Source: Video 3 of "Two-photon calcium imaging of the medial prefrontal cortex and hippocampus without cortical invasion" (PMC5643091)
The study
The authors test whether an 1100 nm laser beam that underfills the back aperture of a high-NA objective, combined with red calcium indicators, can be used to image neurons deep in the mouse brain through a cranial window, leaving the overlying cortical tissue in place.

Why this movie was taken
It is an example of functional imaging during simple conditioning. An awake, head-fixed, water-deprived adult C57BL/6 mouse receives a 4 µl water drop from a spout every 20 s and may lick at any time. Neurons of the medial frontal cortex express R-CaMP1.07 from an injected AAV (human synapsin promoter); this red indicator, shown in grey, brightens when calcium rises. Single panel, one plane in the prelimbic (PL) area, 1100 µm below the cortical surface. Field 509 × 509 µm (about 1 µm per pixel). Recorded at 30 Hz, downsampled to 5 Hz and denoised with a spatio-temporal Gaussian filter; the printed clock runs from 0.0 to 79.8 s. A white circle at bottom right marks water delivery.

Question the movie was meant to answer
At this depth, can signals from individual cells be followed over time, and do they change, where, and with what timing relative to water delivery?

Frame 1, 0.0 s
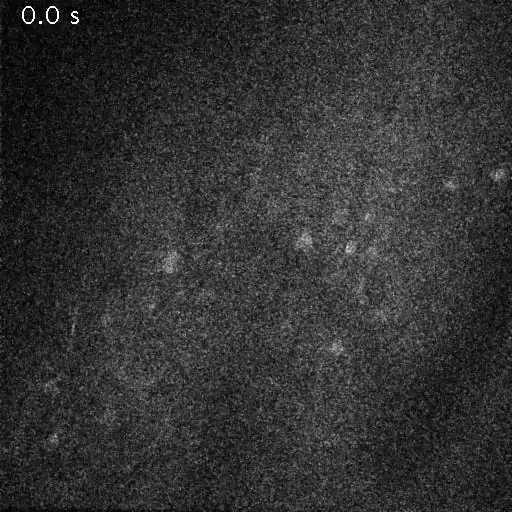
Pyramidal neurons and interneurons of the prelimbic cortex, part of the medial prefrontal circuit, are being read out through their calcium. When such a neuron fires, voltage-gated channels admit calcium. R-CaMP1.07 binds it and brightens within a fraction of a second, then dims more slowly as pumps and exchangers clear the ion, so brief bursts appear as longer flashes. In other work, prelimbic neurons respond to reward, its expectation and actions such as licking, drawing on inputs from thalamus, amygdala, hippocampus and midbrain dopamine neurons. Here, a thirsty mouse gets water every 20 s, so the interval is predictable, and the experiment asks whether individual cells change activity around each drop.

At the start no delivery is marked, and the population looks mostly quiet. Roughly ten scattered spots, the larger ones about 15 µm across and so consistent with cell bodies, stand out weakly from a diffuse haze, probably neuropil and out-of-focus fluorescence. A thin streak is probably a dendrite. Most labelled neurons are likely hidden because resting R-CaMP1.07 is dim. One frame cannot tell whether the visible cells are firing or simply express more indicator or have higher resting calcium; their later changes will decide. This is the baseline for comparison.

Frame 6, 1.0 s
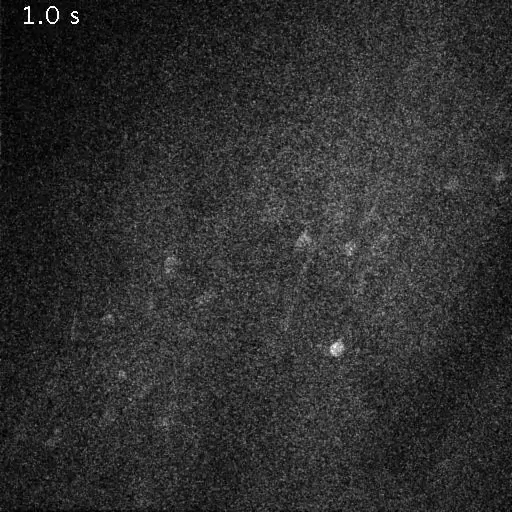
One prelimbic neuron is probably firing a train of spikes. The round cell body in the lower central part of the field was weak at the start, climbs step by step from about 0.4 s, and is the brightest cell at 1.0 s. A single spike would give a quick rise followed by decay, so a climb over more than half a second suggests calcium entering with repeated spikes faster than it is cleared, though temporal filtering also smooths the onset. No water delivery is marked, so this drop-free activity could be spontaneous or linked to licking or expectation.

Its neighbours do not join in. The pyramidal-shaped cell above it stays about as bright, while the two cells at the far right and the large one at left fade, perhaps from calcium clearance. A faint process, probably a dendrite, now runs from near the pyramidal-shaped cell. Because it appears as other structures fade, a slight focal shift from brain movement could explain these weaker changes.

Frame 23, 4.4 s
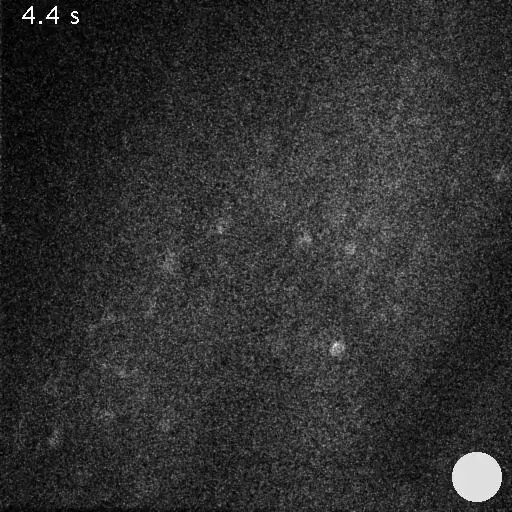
The lower central neuron is dimming after its burst, and this decay began before water arrived. Its cell body peaks near 1.4 s, then dims gradually and is still about half as bright again as at the start by 4.4 s. Pumps and exchangers are removing calcium, but the fall is slow, with a time constant near 5 s. In cortex in vivo, R-CaMP1.07 signals after single spikes decay in about 0.3 s (PMC5480891), so the indicator alone is unlikely to stretch the signal this far. Continued, slowing spiking probably keeps adding calcium, although clearance of a very large load could contribute.

The first drop is marked at 4.4 s but not at 4.2 s, so this burst cannot be a response to that drop; spontaneous activity, licking or expectation remain possible. The pyramidal-shaped cell above brightens modestly to about 1.7 s and then dims too. A small cell to its left, briefly visible near 2.6 s, fades and then roughly doubles between 3.6 and 4.2 s, just ahead of the marker. This rise is weak and alone, so the population shows no coordinated response yet.

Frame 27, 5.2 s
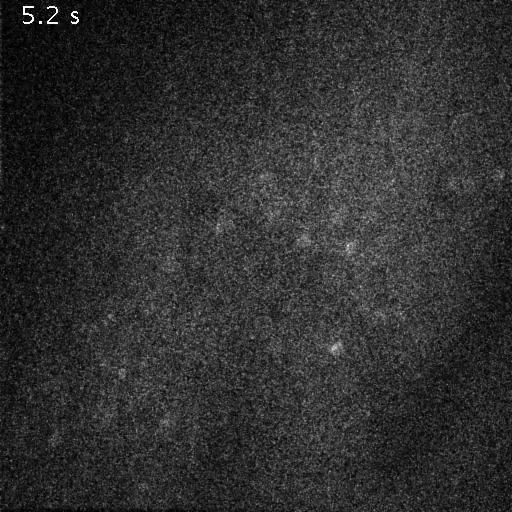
No clear, shared calcium response to the first drop has developed in this prelimbic plane up to 0.8 s after its marker appeared. R-CaMP1.07 rises with a time constant near 0.1 s in cultured neurons (PMC3393713), so a strong common burst should already show; these cells probably did not fire strongly together at delivery. Weak firing could be lost in the noise, and a response tied to drinking could come later.

The lower central neuron remains the brightest but keeps dimming at much the same slow pace, with no new rise. Its outline keeps about the same width and position, so the dimming is better explained by falling calcium than by the soma leaving focus. The large cell at left fades slightly, and of the two cells above the central neuron the right-hand one is marginally brighter and the left-hand one steady to slightly dimmer. These changes are close to the noise and need no burst. Delivery itself has therefore not visibly altered the plane.

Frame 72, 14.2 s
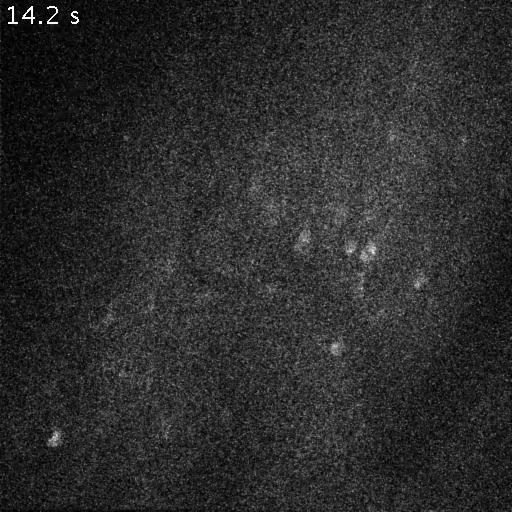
Individual prelimbic neurons now fire at different times after the drop instead of as one volley. The earliest are a cell just above the triangular, pyramidal-shaped neuron and its neighbour to the right, with a weaker cell at upper right. They rise together between about 5.6 and 6.4 s, 1.2 to 2 s after the marker, a delay that would suit the start of drinking. The brightest of them then clears its calcium over several seconds.

The lower central neuron, dim by 7.0 s, starts a new burst at about 7.2 s, 2.8 s after delivery, is near its peak at 9.4 s and fades by 14.2 s. Its burst before the drop makes spontaneous firing equally plausible. The large cell left of centre brightens next, peaking near 10.8 s, 6.4 s after delivery.

Others then take over. The far lower-left cell is bright by 12.8 s, and the right-hand cell of a close pair climbs unevenly from about 8.8 s to 13.8 s, with a process below it, probably its dendrite. The left cell of that pair stays nearly steady, so a focal shift alone is unlikely. Such staggered activity could reflect different inputs to each cell; repeated drops must show whether the order is reproducible.

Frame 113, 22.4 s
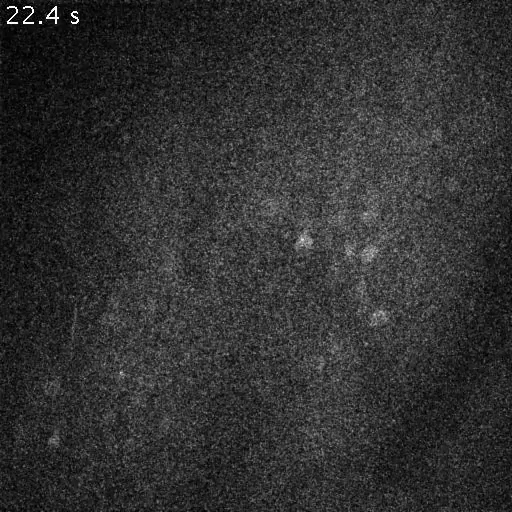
Prelimbic activity keeps passing between individual cells as the next drop, expected at about 24.4 s, approaches. The far lower-left cell clears most of its calcium, while the right-hand cell of the close pair, with the process below it, fires in repeated bursts: it dips near 17.7 s, is bright again at 18.5 s, sags by 20 s and recovers near 21.7 s. The triangular cell to the left of the pair dims by 16.5 s, brightens unevenly and peaks near 21.0 s, probably with a new burst. Its tapering top suggests a pyramidal soma with its apical dendrite. Brief signals in two upper cells, at about 17.2 and 20.4 s, also show a process extending the same way, suggesting aligned dendrites.

A cell just beside the lower central neuron flashes near 19.8 s, and one below the pair emerges at about 20 s and strengthens by 22.4 s. These rises precede any second delivery marker, so they could reflect expectation, licking or spontaneous firing. The lower central neuron remains faint from 20 to 22 s, the stretch 2 to 4 s before the expected drop when its first burst would have recurred. This weakens a fixed expectation signal for that cell.

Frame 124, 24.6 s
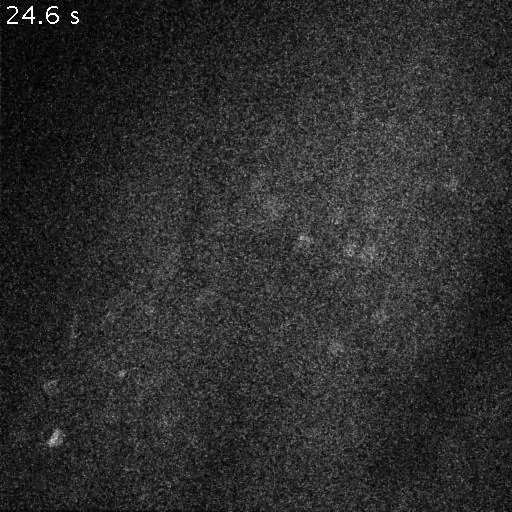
The far lower-left neuron probably fires a new burst just ahead of the expected second drop. It is weak at 23.6 s, then more than doubles by 24.4 s and remains bright at 24.6 s, a fast onset that suggests a cluster of spikes. No delivery marker has appeared by 24.6 s, so this rise begins before the drop and cannot be a response to it. Expectation, licking or chance fit better, although temporal filtering can shift an onset slightly earlier. The same cell was bright about 8 to 9 s after the first drop, so its timing is not yet reproducible.

Most other active cells are quieting. The triangular neuron dims gradually, and the cell below the close pair does so after about 23.2 s, probably clearing calcium. Within the pair, the right-hand cell sags, briefly recovers near 24.2 s and falls again, while its left neighbour regains its usual level after a short dip. A far-right cell brightens from about 22.8 s, peaks near 23.8 s and fades, and the lower central neuron is only faintly visible. The population therefore shows no shared rise as the drop falls due.

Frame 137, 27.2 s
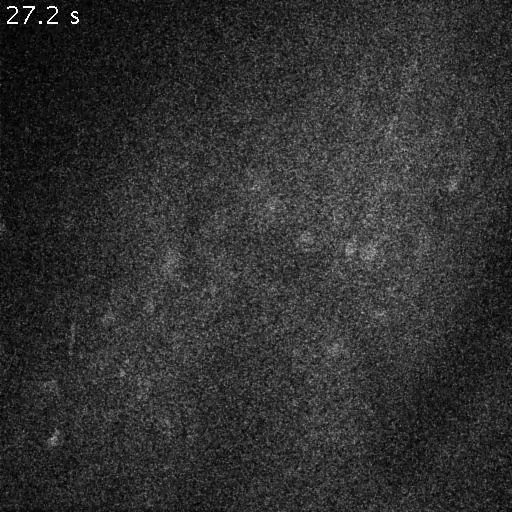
A few prelimbic neurons probably increase firing after the second drop, but not in a shared volley. The delivery marker first shows at 24.8 s, so the far lower-left neuron's burst, under way from about 23.8 s, began roughly 1 s before it. That favours expectation, licking or chance over a response to the drop. This cell now dims through 27.2 s as it clears its calcium.

The right-hand cell of the close pair brightens by 25.4 s, stays high through 26.4 s, then declines. The broad cell left of centre emerges by 26.0 s and peaks near 26.5 s, while the far-right cell strengthens to about 26.6 s.

Over the same period, the lower central neuron, the cell below the pair and a thin process at left fade and then partly return. This suggests a small temporary focal shift, perhaps from licking, which could exaggerate the rises. The left-of-centre and far-right cells remain above their earlier level once those structures return, so part of their rise is probably real calcium.

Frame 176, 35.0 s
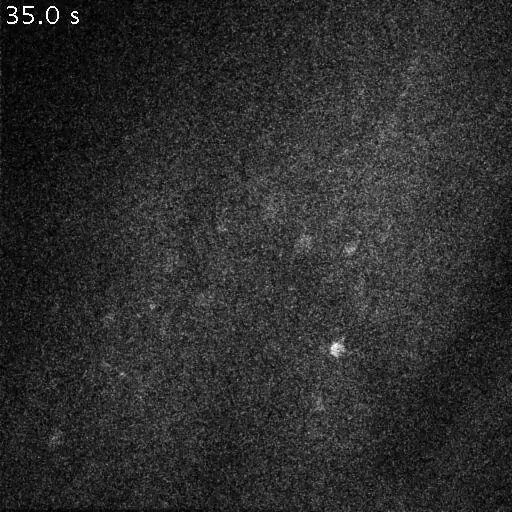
The lower central prelimbic neuron probably fires a new burst at about the same delay after water as last time, a hint of reproducible timing. It is dim at 27.2 s and bright by 28.4 s, with its rise starting near 28.0 s, about 3.2 s after the second marker, compared with 2.8 s after the first drop. That delay would suit drinking, licking or reward evaluation better than a direct sensory response to the drop; in rats, licking activates many prelimbic neurons (PMC3622888). Two trials and its pre-drop burst still leave chance open. This time the signal sags by 31.2 s, rises again to about 32.1 s, sags near 33.7 s and is strongest at 35.0 s, suggesting repeated bursts rather than slow clearance of one load.

The left-of-centre neuron also repeats: it builds from about 30 s and peaks near 32.0 s, about 7 s after delivery and close to its 6.4 s delay after the first drop, then largely clears by 35.0 s. The triangular cell peaks near 33.6 s, and a small cell below the lower central one flashes near 34.2 s. The left cell of the close pair stays fairly steady, so focal drift alone is unlikely to explain these changes.

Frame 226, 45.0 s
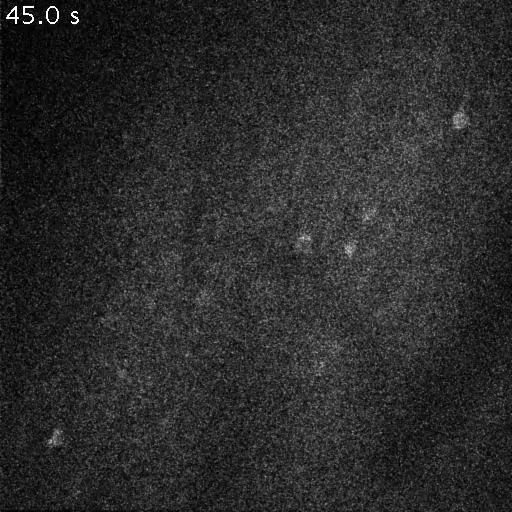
The far lower-left neuron probably raises its firing again as a drop falls due. It is still faint at 44.0 s but clearly brighter at 45.0 s, with no third marker yet shown. That repeat strengthens the case for expectation or anticipatory licking, although licking is not visible and two intervals could coincide by chance.

A small group fires earlier. Between 38.6 and 39.2 s the triangular cell doubles its signal while a cell above the close pair and one at upper right brighten with it, and the upper far-right cell follows from 40.0 s. Shared input could recruit them together. The triangular cell had a weaker rise near 36.6 s; it is now strongest near 41.4 s and fades by 45.0 s, leading the expected drop by about 4 s, much like its peak near 21.0 s. Its extra bursts argue against a strict timer.

Meanwhile the lower central neuron clears its calcium from about 35.4 s and is nearly lost by 45.0 s. The cell above the pair peaks near 43.6 s, and the upper far-right cell builds to 45.0 s. The left cell of the pair stays fairly steady, so these time courses probably reflect different firing rather than one focal shift.

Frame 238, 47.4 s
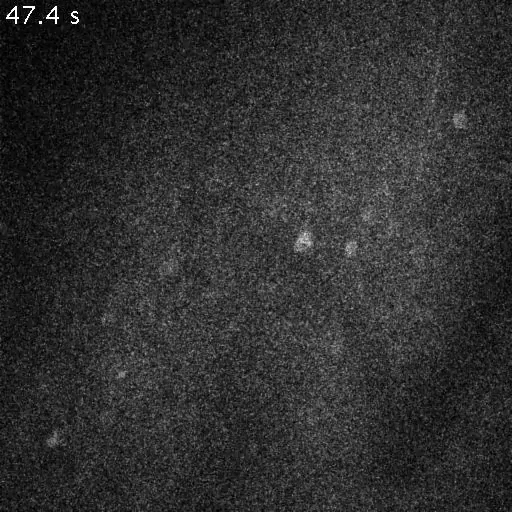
The triangular neuron probably fires a new burst just after the third drop. It is at a low point when the marker first shows at 45.2 s, starts up by 45.6 s, is clearly brighter by 45.8 s and stays high through 47.4 s, suggesting repeated spikes. This is the tightest link to delivery so far and would suit a sensory cue or the start of licking. However, the cell was dimming after the second drop and has also burst between drops, so a reliable water response is not established. The left cell of the close pair stays fairly steady, arguing against a field-wide focal change.

The far lower-left neuron was already rising before the marker, peaks near 45.4 s and dims by 47.4 s as calcium clears. Its lead this time is only about 0.4 s, which temporal filtering could partly produce, so it supports anticipation more weakly than the 1 s lead before the second drop. The upper far-right cell dims slowly, and the cell above the pair is little changed. A thin process, probably a dendrite, appears near the far-right cell, reflecting dendritic calcium or a small focal shift. The lower central neuron has not clearly fired yet, and its earlier post-drop delays of about 3 s have not quite been reached.

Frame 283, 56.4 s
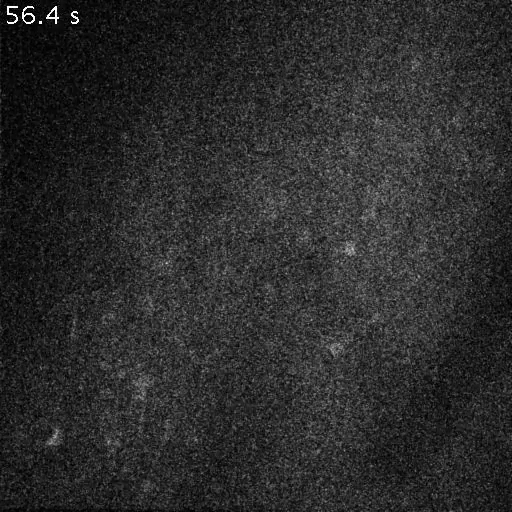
The lower central prelimbic neuron probably fires a strong burst again, now after all three drops. It is only faint at 49.2 s but the brightest cell by 50.4 s, so its rise comes roughly 4.2 to 5.2 s after the third marker. That is later than after the first two drops, favouring drinking, licking or reward evaluation over a rigid delay. It holds a reduced level until about 53 s and fades through 56.4 s as firing slows and calcium clears.

The triangular neuron clears its own load between 48.6 and 50.4 s without another burst, while an upper cell with a tapering process is bright from about 48.4 to 50 s. The left-of-centre cell peaks near 51.6 s, 6.4 s after delivery, as it did 6 to 7 s after both earlier drops. It also rises briefly near 47.8 s. Two far-right cells are clearest near 53.4 s, when a small cell near the lower edge flashes, suggesting sequential recruitment.

The far lower-left neuron brightens again from about 55.6 s, some 9 s before the next expected drop, weakening a purely anticipatory role. Nearby processes also appear, so a small focal shift could contribute.

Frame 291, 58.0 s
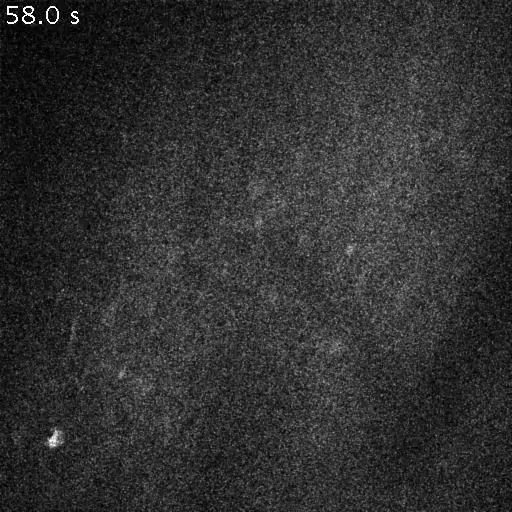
The far lower-left neuron probably adds another burst to the activity it began before 56.4 s. Its soma dips slightly near 56.6 to 57.0 s, climbs from about 57.2 s and is the brightest cell by 58.0 s, more than doubling within 0.8 s, which suggests clustered spikes. The last drop was more than 12 s ago and the next is about 7 s away, so this cell does not simply anticipate water. Spontaneous firing, or licking between drops, fits better.

Tissue movement could contribute, because the soma changes from a crescent to a fuller outline. However, the thin process above it, probably a dendrite, is still weak at 57.6 to 57.8 s, when the soma has already brightened strongly, and returns only from 58.0 s. The two do not change in step, so real calcium entry probably dominates.

The compact left cell of the close pair holds until 57.4 s, then dims, and the lower central neuron below it also fades slightly. Both could be clearing calcium or moving slightly in focus. The population shows no shared rise.

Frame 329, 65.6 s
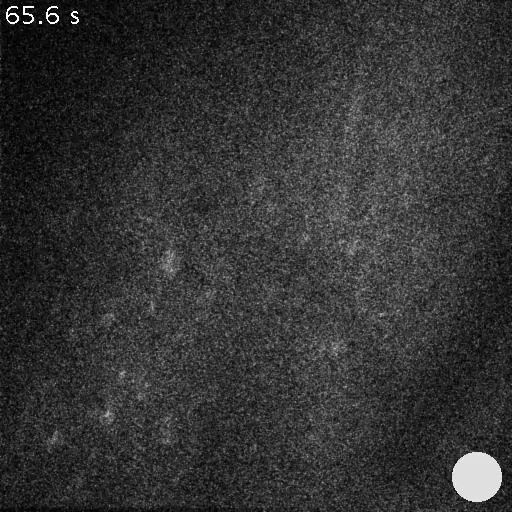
The far lower-left prelimbic neuron clears calcium from its burst instead of firing again before the fourth drop. Its soma dims steadily after 58.0 s and is faint by 64.4 s, and it remains weak when the marker shows at 65.6 s. Its rises before the second and third drops therefore do not repeat, further weakening a fixed expectation signal and favouring spontaneous activity or variable licking.

Activity meanwhile passes among other cells. The small cell near the lower edge flashes again near 60 s. The cell below the close pair emerges by 60.6 s, is strongest around 62 to 63 s and has mostly faded by 64.4 s, while the left-of-centre cell shows a modest rise near 61.8 s. A lower-left cell flashes near 63.8 s. The lower central neuron strengthens only slightly. These differing time courses suggest separate bursts.

From about 65.2 s the left-of-centre cell and a small lower-left cell, both weak at 64.4 s, begin to brighten together and are clearly up by 65.6 s. This onset falls just before or at delivery once filtering is allowed for, so sensory, licking and expectation explanations remain open. Most other cells do not join; a faint process appearing at upper right means a small focal shift may contribute.

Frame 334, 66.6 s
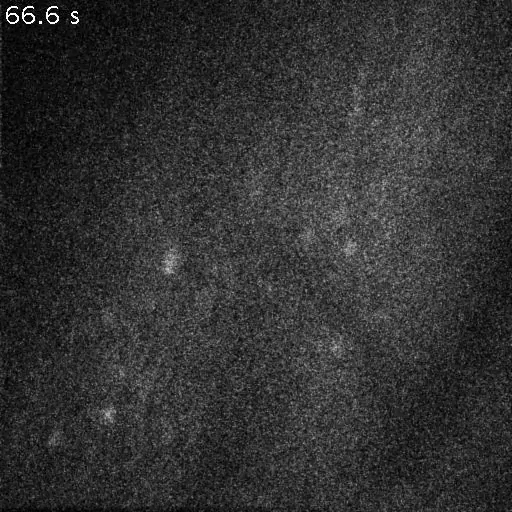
The left-of-centre prelimbic neuron probably keeps firing through the fourth drop. Its soma brightens from 65.6 to about 66.0 s and holds near that level through 66.6 s, so calcium entry is probably close to balancing clearance. This cell also rose within about 1 s of the second marker, but its peaks 6 to 7 s after each of the first three drops show that this early rise is not its only timing. The rise had already begun by the first marked frame, so licking or expectation remains as plausible as a response to water.

The small lower-left cell rises over the same half second and stays active. Two cells about 150 µm apart starting together suggests a shared input rather than chance, though one occasion cannot show it. The left cell of the close pair becomes modestly clearer from 66.2 s, returning to its usual level. The thin process at upper right, probably a dendrite, is clearest around 65.8 to 66.0 s and then weakens, as do two faint lower-left structures. A slight focal shift could explain these weaker changes. No population-wide volley develops within 1 s of delivery.

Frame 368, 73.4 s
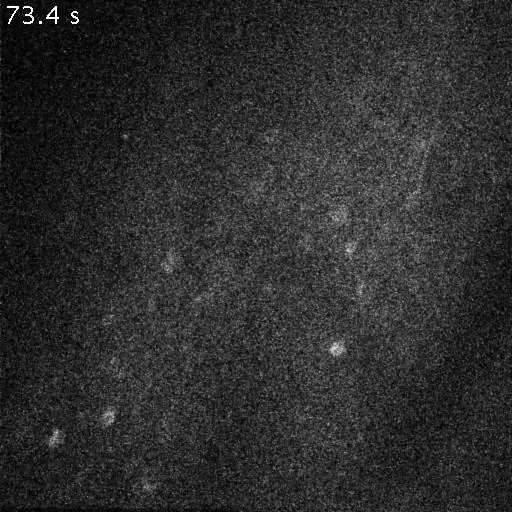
The lower central neuron probably fires another strong burst, so it has now done so after all four drops. It is faint at 70.6 s, bright by 71.2 s and still high at 72.4 s before dimming slightly, placing its rise about 5 to 6 s after the marker. That is later than after any earlier drop, following starts near 2.8, 3.2 and 4.2 s. Such slowing fits variable drinking, licking or reward evaluation better than a response to the drop itself.

The left-of-centre neuron clears its calcium by about 71 s, then rises again near 72.2 s, 6.6 s after delivery, as it did 6 to 7 s after each of the three earlier drops. Its delay has stayed more constant than the lower central neuron's, so the two are probably not one fixed chain. The small lower-left cell sags near 69.3 s and then climbs from about 69.8 s, ahead of the lower central neuron, and stays high to 73 s; the far lower-left neuron follows at 73.4 s.

A long straight process at upper right, probably a dendrite, appears near 72 s and remains visible, a little weaker at 73.4 s. A focal shift may enhance some weak signals, though the compact left cell of the close pair stays visible throughout.

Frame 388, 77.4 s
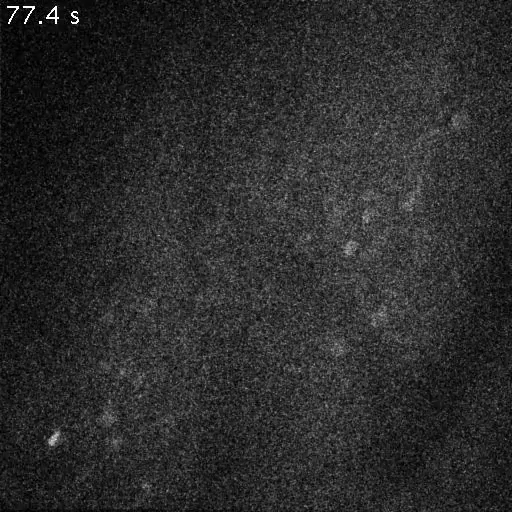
The far lower-left prelimbic neuron probably fires repeated spikes while the lower central neuron clears its post-water burst. The far lower-left soma climbs from 73.4 s to its brightest near 75.4 s, about 10 s after the fourth drop, then dims slowly through 77.4 s. It was also active roughly 8 to 9 s after the first drop and 11 to 13 s after the third, so a loose late phase is possible, but its bursts around the second and third drops argue against a simple post-reward role.

The lower central neuron declines gradually and is faint by 77.4 s, consistent with calcium clearance after firing slows. The left-of-centre cell also clears, having largely faded by 74.8 s. The small lower-left cell loses about half its signal.

The process at upper right, probably a dendrite, stays visible, brightest around 74 to 76 s and weaker later. Of the two cells above the close pair, the left fades as the right becomes clearer. The compact left cell of the pair, just below them, stays visible, so a field-wide focal shift alone is unlikely. The upper far-right neuron begins a weak rise from about 75 s.

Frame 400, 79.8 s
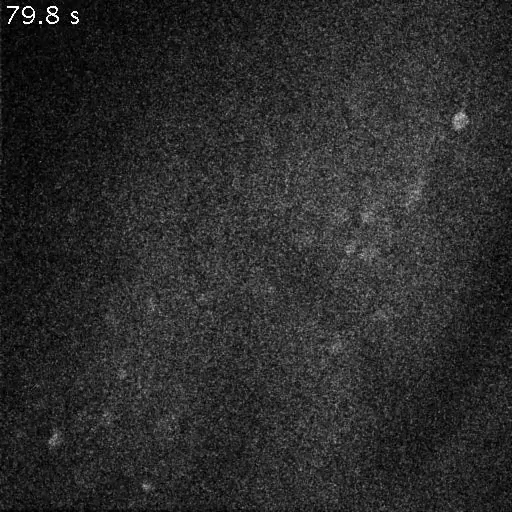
A neuron at the upper far right probably fires a new burst about 12 s after the fourth drop, with the next not due for several seconds. Its soma climbs from faint at 77.4 s to bright by 78.8 s, then holds through 79.8 s, suggesting repeated spikes. Spontaneous firing or licking fits better than a direct response to water. The small cell near the lower edge gives a shorter signal, strongest around 78.2 to 78.4 s and then fading, while the far lower-left neuron keeps clearing its calcium. These opposite changes argue against one focal shift, though a small shift could explain the left cell of the close pair dimming at 79.8 s as its right neighbour reappears.

Over the four drops, activity stays mostly asynchronous. Two links to reward repeat: the lower central neuron starts bursts about 3 to 5 s after each drop, later each time, and the left-of-centre neuron peaks 6 to 7 s after each. Both also fire at other times, and four trials without lick records cannot separate drinking, licking and reward evaluation.

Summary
Prelimbic neurons fire in separate bursts. Calcium enters with spikes, R-CaMP1.07 brightens, and the signal then fades over seconds as firing slows and calcium is cleared. Throughout the movie, activity passed between scattered cells, with no population-wide volley at the drops first marked at 4.4, 24.8, 45.2 and 65.6 s.

The lower central neuron fired before the first drop (about 0.4 to 1.6 s), then brightened after every drop, by 8.2, 28.4, 50.4 and 71.2 s. The left-of-centre neuron peaked 6 to 7 s after every drop (near 10.8, 32.0, 51.6 and 72.2 s), but also near 26.5 and 66.0 s. The far lower-left neuron was bright near 13, 24.4, 45.4, 58.0 and 75.4 s, so it followed no fixed delay. The triangular neuron also burst at varied times. These differing time courses probably reflect different inputs to each cell, including spontaneous activity and perhaps drinking or licking; in rats, licking activates many prelimbic neurons (PMC3622888). Small focal shifts may have altered the weaker signals, but steady cells kept their place and brightness well enough to exclude a large one.

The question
The movie clearly shows that individual cells can be followed at this depth: the far lower-left neuron can be found in the same place at 0.0, 14.2, 45.0 and 79.8 s while its brightness changes. Active cells are scattered through the plane, with a loose group right of centre.

Timing relative to water is answered only partly. The lower central neuron starts to brighten about 3 to 5 s after all four drops, and the left-of-centre neuron peaks 6 to 7 s after all four. Sliding each whole trace in time reproduces as much signal in those post-drop periods for about 3 in 100 shifts for the lower central neuron and fewer than 1 in 100 for the left-of-centre one. However, the cells and periods were chosen after seeing the movie, and both cells also signal at other times. With four drops, no unrewarded comparison and no lick record, the movie cannot separate water, licking, expectation and chance.

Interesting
1. The lower central neuron starts later after each successive drop, at about 2.8, 3.2, 4.2 and 5 s. Slower drinking as thirst falls could explain this. Confidence is low with four trials; lick sensing, many drops and varied thirst would test it.

2. The left-of-centre neuron keeps a steadier delay (peaks about 6.4, 7.2, 6.4 and 6.6 s after the drops) while the lower central neuron slips later. The gap between them shrinks, so they may follow different events after reward, rather than one fixed chain. Confidence is low to moderate; lick records, many drops and shuffled drop times would test it.

3. Small groups sometimes start together while their neighbours do not: three cells near 6 s, the triangular cell with two others near 38.8 s, and the left-of-centre and small lower-left cells, about 150 µm apart, near 65.4 s. Shared input could recruit such groups. Confidence is low, because each group appeared once and small focal shifts are possible; longer recordings with focal-drift correction and a test of co-activation against chance would settle it.

